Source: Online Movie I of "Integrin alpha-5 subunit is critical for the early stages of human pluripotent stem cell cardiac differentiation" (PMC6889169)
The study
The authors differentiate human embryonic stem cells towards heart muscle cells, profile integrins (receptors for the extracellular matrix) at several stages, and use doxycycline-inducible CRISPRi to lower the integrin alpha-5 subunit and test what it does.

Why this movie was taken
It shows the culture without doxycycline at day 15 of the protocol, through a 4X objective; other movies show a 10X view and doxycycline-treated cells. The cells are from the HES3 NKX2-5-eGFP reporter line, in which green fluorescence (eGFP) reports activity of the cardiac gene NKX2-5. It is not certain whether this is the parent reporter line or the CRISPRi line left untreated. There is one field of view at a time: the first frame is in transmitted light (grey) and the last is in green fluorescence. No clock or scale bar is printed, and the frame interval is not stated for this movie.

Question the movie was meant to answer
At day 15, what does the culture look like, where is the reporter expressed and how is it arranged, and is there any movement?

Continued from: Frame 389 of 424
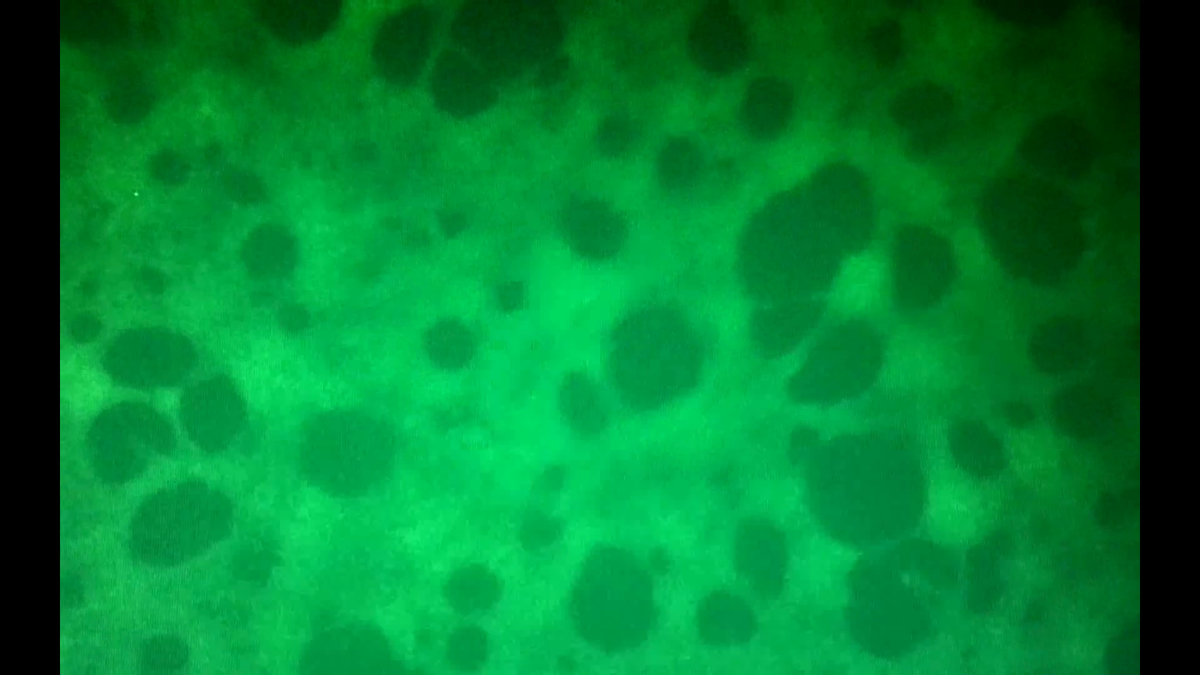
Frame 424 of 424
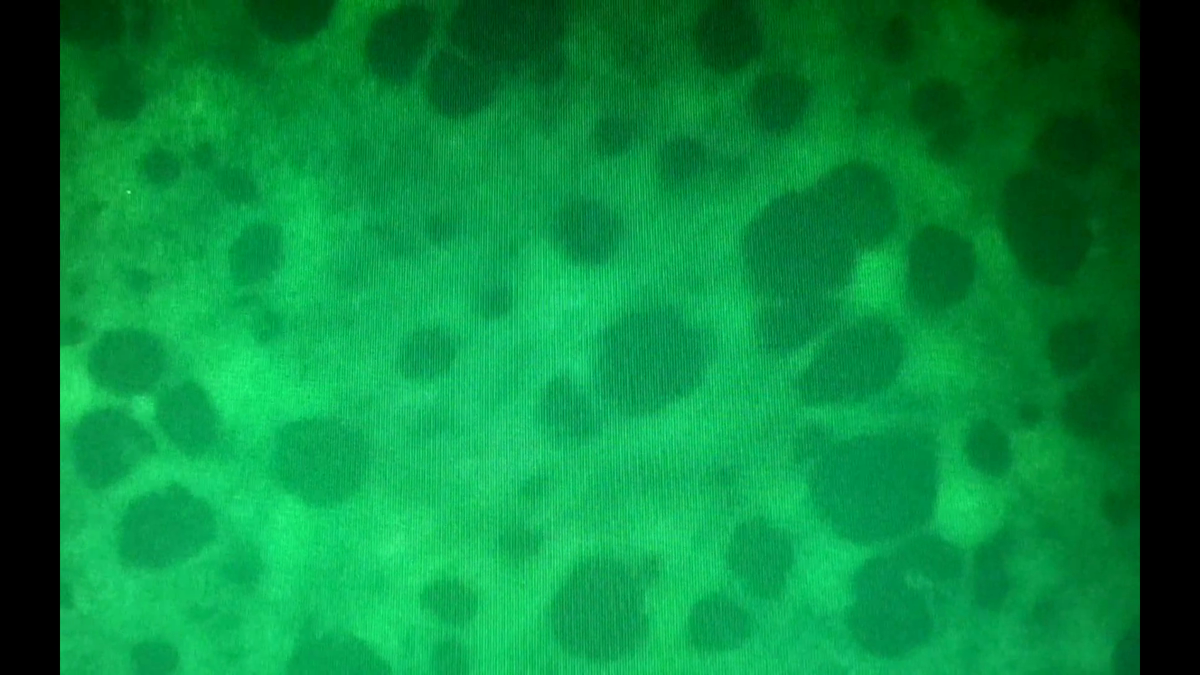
The NKX2-5-eGFP-positive sheet completes one more beat and ends as the next begins, at the same repeat of about 24 frames. The large islands finish the previous contraction near frame 390. The cluster's islands then narrow near 403 while the central island is drawn into a broad, tilted oval; about 9 frames later the central island narrows and the large islands draw closer to it. The sheet spreads again, and in the current frame the cluster side is starting to shorten once more.

Cluster-side shortening leads that of the central and large islands by about 9 to 12 frames, in the same order as before. A contraction wave crossing from the cluster side explains this better than two pacemakers, which would have to hold the same delay in every region between them. A distant pacemaker or a circulating wave would both fit, and tissue motion need not follow excitation exactly.

The islands keep returning to similar shapes, so adhesions, probably including integrins, survive repeated loading. Without induced knockdown, day 15 therefore yields a widespread, cohesive cardiac sheet that contracts rhythmically. What alpha-5 contributes requires the doxycycline comparison; in another human differentiation protocol, antibodies blocking alpha-5 did not reduce cardiomyocyte yield (PMC9236614), so its role cannot be assumed.

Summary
By day 15 without doxycycline, the HES3 culture is a dense, cohesive tissue that beats. In transmitted light (frames 36–241), narrow gaps in the thick tissue lose about a quarter to a third of their open area and reopen about every 24 frames, without closing. A round clearing further away barely deforms, but the shortening itself crosses the sheet, from tissue beyond the gaps to the opposite side. In fluorescence (frames 242–424), NKX2-5-eGFP fills a nearly continuous network around rounded, reporter-poor islands. These islands stretch, narrow and recover at the same repeat of about 24 frames, always in the same order: the far cluster first, the central island about 7 to 10 frames later, the large islands next, and the outermost tissue last, about 18 frames after the cluster side.

The underlying process is probably the usual cardiac one: a source fires, excitation passes through gap junctions, calcium rises and sarcomeres shorten, then calcium removal lets the tissue recoil, helped by neighbours that shorten later and pull it open. The movie shows only the mechanical result. Islands and gaps return to similar shapes and thin strands hold, so cell–cell and matrix attachments, probably including integrins, survive repeated loading. Gap closure is about equally deep from beat to beat, so no weakening is evident.

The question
The movie answers this clearly for appearance, reporter arrangement and movement. The culture is a dense, uneven sheet with clearings (frame 36). NKX2-5-eGFP is widespread, forming a continuous network interrupted by reporter-poor islands (from frame 242). The tissue beats rhythmically in both views, as a contraction that sweeps across the field once per beat (for example cluster at frame 310, central island at 316, lobed island at about 321).

It answers only partly which cells contract, because reporter-positive cells may be dragged by neighbours. It gives no beat rate in real time, percentage of positive cells or per-cell expression. It cannot show what alpha-5 does, which needs the doxycycline-treated culture; in another protocol, blocking alpha-5 with antibodies did not reduce cardiomyocyte yield (PMC9236614).

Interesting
1. The contraction travels across the sheet in a constant order, and its crossing takes most of a beat, so one wave enters soon after, or even as, the last leaves. This could be slow conduction from a pacemaker out of view or a circulating wave, as arises spontaneously in rings of human stem-cell-derived cardiomyocytes (PMC7070090). Confidence is high in the mechanical order and the 24-frame repeat, and low on the cause, since motion does not always follow excitation in such sheets (PMC7511828). Fast calcium or voltage imaging of the whole well, with local pacing or a cut across the wave's path, would test it.

2. Reporter-poor islands have smooth, rounded outlines, and many lack an obvious matching clearing in transmitted light. They may be NKX2-5-negative cells sorted from cardiomyocytes, or openings shaped by tension in a different field. Confidence is high in the pattern, low in its identity. Registered transmitted and fluorescence images, with nuclear, troponin, stromal and endothelial stains, would decide.

3. Thin reporter-positive strands bridge neighbouring islands and persist through beating. They could be load-bearing, perhaps aligned, myocyte bundles. Confidence is high that they persist, low that they bear load or conduct. Sarcomere, fibronectin and integrin staining, followed by laser cutting with recoil and calcium measurements, would test this.

